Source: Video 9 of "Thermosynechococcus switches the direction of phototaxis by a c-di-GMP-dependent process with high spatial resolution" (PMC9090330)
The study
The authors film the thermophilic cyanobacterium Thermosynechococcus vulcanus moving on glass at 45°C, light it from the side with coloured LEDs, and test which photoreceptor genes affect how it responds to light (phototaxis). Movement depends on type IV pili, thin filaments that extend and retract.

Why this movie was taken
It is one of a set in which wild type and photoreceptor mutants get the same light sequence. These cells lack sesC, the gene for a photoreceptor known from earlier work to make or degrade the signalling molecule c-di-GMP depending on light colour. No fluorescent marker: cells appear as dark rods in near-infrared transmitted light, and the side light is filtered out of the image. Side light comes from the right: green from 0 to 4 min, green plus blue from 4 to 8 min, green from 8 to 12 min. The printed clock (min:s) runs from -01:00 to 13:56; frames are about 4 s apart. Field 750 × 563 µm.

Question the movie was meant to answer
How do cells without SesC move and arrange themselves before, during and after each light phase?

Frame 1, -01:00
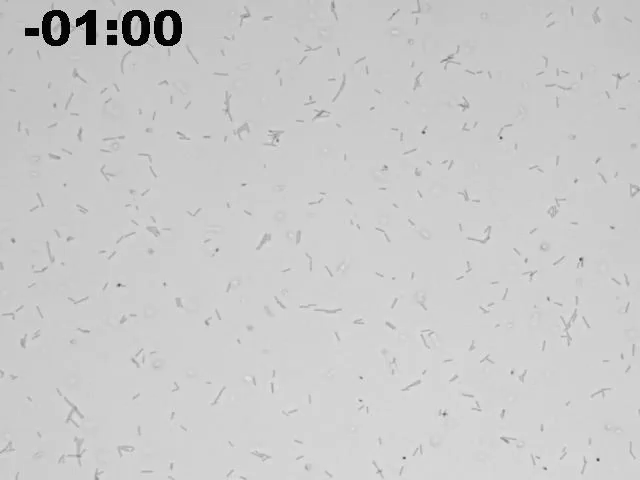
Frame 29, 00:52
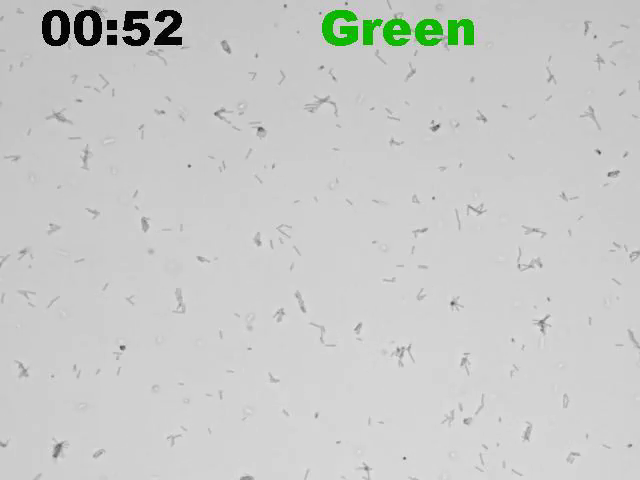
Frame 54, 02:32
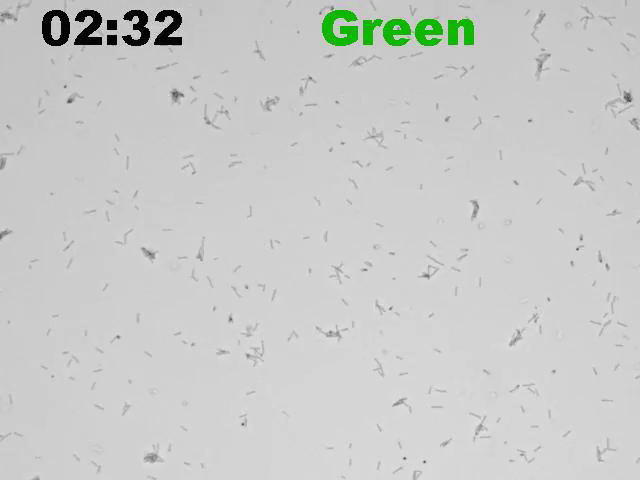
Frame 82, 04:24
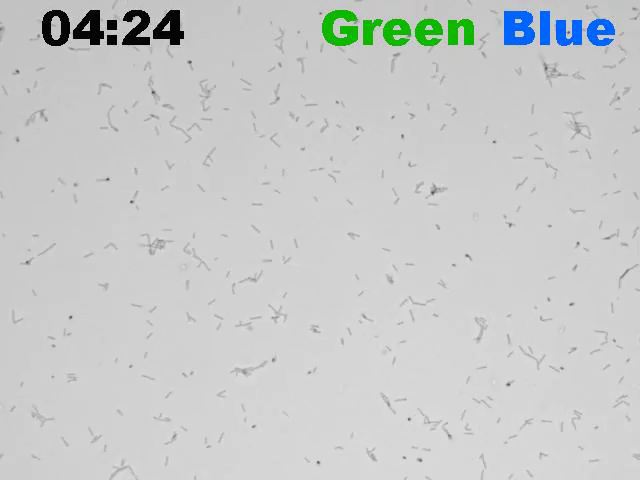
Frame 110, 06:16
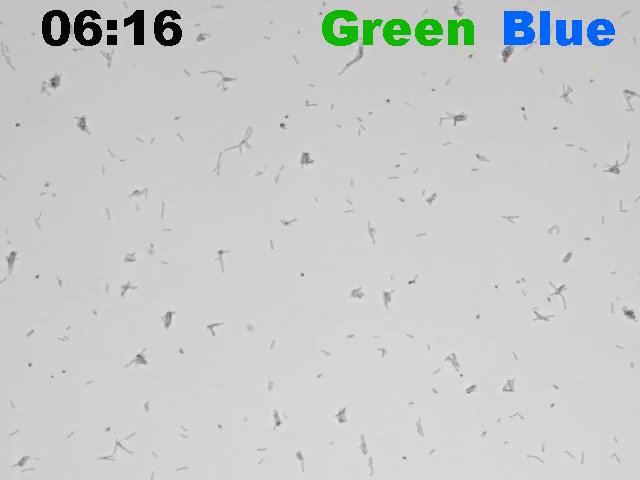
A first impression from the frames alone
The two dark periods differ: cells move before light but stop after it. Frames and earlier tracking: rods move at about 0.9 µm/s without direction in the first dark minute. After green ends they drop below 0.2 µm/s by 12:24 and recover only to about 0.3 µm/s. Darkness alone therefore does not stop the pili. Inference: the stop may be a reaction to the loss of light, or an after-effect of illumination, rather than a simple need for light energy. Light exposure before -01:00 is unknown and could explain the initial motility.

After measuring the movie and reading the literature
Switching the light off briefly freezes moving cyanobacteria
Cyanobacteria that wander in the dark before a light is turned on nearly stop within about 15 seconds of that light going off and then partly start moving again in darkness, in 7 of 8 light-off events filmed in wild type and in three photoreceptor mutants.

Two tests that would settle the cause cannot be run on these movies: a long dark period with known light history, and blocking photosynthesis or dimming gradually. What follows is behaviour, not mechanism.

The two dark periods do differ. In ΔsesC, isolated rods move at a median 1.19 µm/s without net direction in the minute before light. Within about 12 s of green ending they fall to 0.28, stay near 0.2 for the first minute, and reach 0.35-0.38 by the end. Displacement over 20 s is 11.3, 2.3, then 4.7 µm. Frame differencing, which needs no tracking, agrees. No immobile-cell control was opened, so 0.2 µm/s is an upper limit.

This is not special to the mutant. Across six movies (three wild type, one each of ΔsesA, ΔsesB and ΔsesC), 7 of 8 light-off events show a 67-84% drop and a partial rise while still dark. The eighth, the second in the green-plus-blue movie, began with already slow cells and showed no recovery. None of the eight regains the opening dark speed.

The best case is wild type with green on and off. After 4 min of light, speed falls from 0.75 to 0.19, rises to 0.33 by 2-3 min, and stays there; green then gives 0.88. In that movie damage or fatigue cannot explain the stop. In the green-plus-blue movie, by contrast, renewed light did not restore speed, so fatigue or loss of motile cells may lower plateaus there.

Because cells restart without light, darkness alone does not hold them still. There seem to be two components: an undershoot tied to light-off, and a lower dark level. Earlier light during chamber filling may have raised the opening minute: Methods state no dark adaptation, the paper's longer dark control shows little displacement, and speed slips within that minute in two of the five movies where I split it, but not in the other three.

The undershoot may be an energy or redox dip that respiration later covers, or a sensory step-down. A purely lasting energy shortage is unlikely; a passing one is not excluded. SesA, SesB and SesC are each dispensable; redundancy is untested.

The paper plots the stop as straight vertical traces after light-off (Figs 2F, 3D), but the passages I found do not discuss it. In Synechocystis, green-off is known to cut speed about 40% while unbiased motion continues. The deeper, transient drop here is a new case of a known kind.

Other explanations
(1) Lasting lack of light energy alone, about 10%. For: onset within seconds, rescue by green in v5. Against: recovery in the dark in 7 of 8 events. Note that incomplete recovery (0 of 8) leaves room for a lasting part. (2) Sensory step-down through photoreceptors or c-di-GMP, about 35%. For: fast, adapts. Against: not abolished in any of 3 single ses mutants; double mutants and other receptors untested. (3) Carry-over from earlier light makes the opening minute fast. For: no dark adaptation stated; paper's dark cells at 4+ min show -2±9 µm/min and mostly upright traces; slight fall within the opening minute in v5 (0.63 to 0.55) and v10 (0.96 to 0.92). Against: no fall in main, v7, v8 (1.19 to 1.20, 0.76 to 0.78, 1.10 to 1.13). It cannot explain the undershoot. (4) Fatigue, phototoxicity or surface change. Against: drop after only 4 min of light and full rescue in v5. For: v6 slows progressively and is not rescued, though its motile cells also leave as clumps. Cannot be excluded as the reason for lower plateaus; under 5% for the stop itself. (5) Imaging artefact, under 2%: v5 and v6 hold 90 exact duplicate frames each, removed before analysis; main has none.

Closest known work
Nearest, opened (passages): PMC5340875, Chau 2017, Synechocystis. Same: when green goes off, direction is lost and single-cell speed drops about 40% (less after red), dark cells still move without bias, and green restores it; energetics and receptor deactivation are both proposed; earlier work is cited in which speed was kept in the dark after white light. Different, and what is left as new: a deeper drop (67-84%) that is deepest in the first minute and partly recovers in darkness, in a rod-shaped thermophile at 45°C, and in three single ses mutants. Opened (passages): PMC13383048, 2025: light-dark steps change direction in Phormidium filaments, which move faster in dark than in red; DCMU blocks accumulation in light. Related sensing, different outcome. PMC4758948 and PMC8609350: opened at dark-related words, nothing on this found. PMC3763999: seen in search only, not opened.

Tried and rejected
Rejected as causes of the drop: duplicate frames (v5 and v6 only, removed), drift, brightness change, failed linking, a ΔsesC-specific effect. A light-ON dip in ΔsesC and ΔsesA (1.2 to about 0.8 and 0.7 µm/s) was inconsistent, since WT v7 speeds up, and was not pursued. Counts of very dark compact objects did not separate upright cells from clumps. A check gave no output and was rerun as checks. An extra folder (blue-light movie) was looked at but has no light-off and was not used.

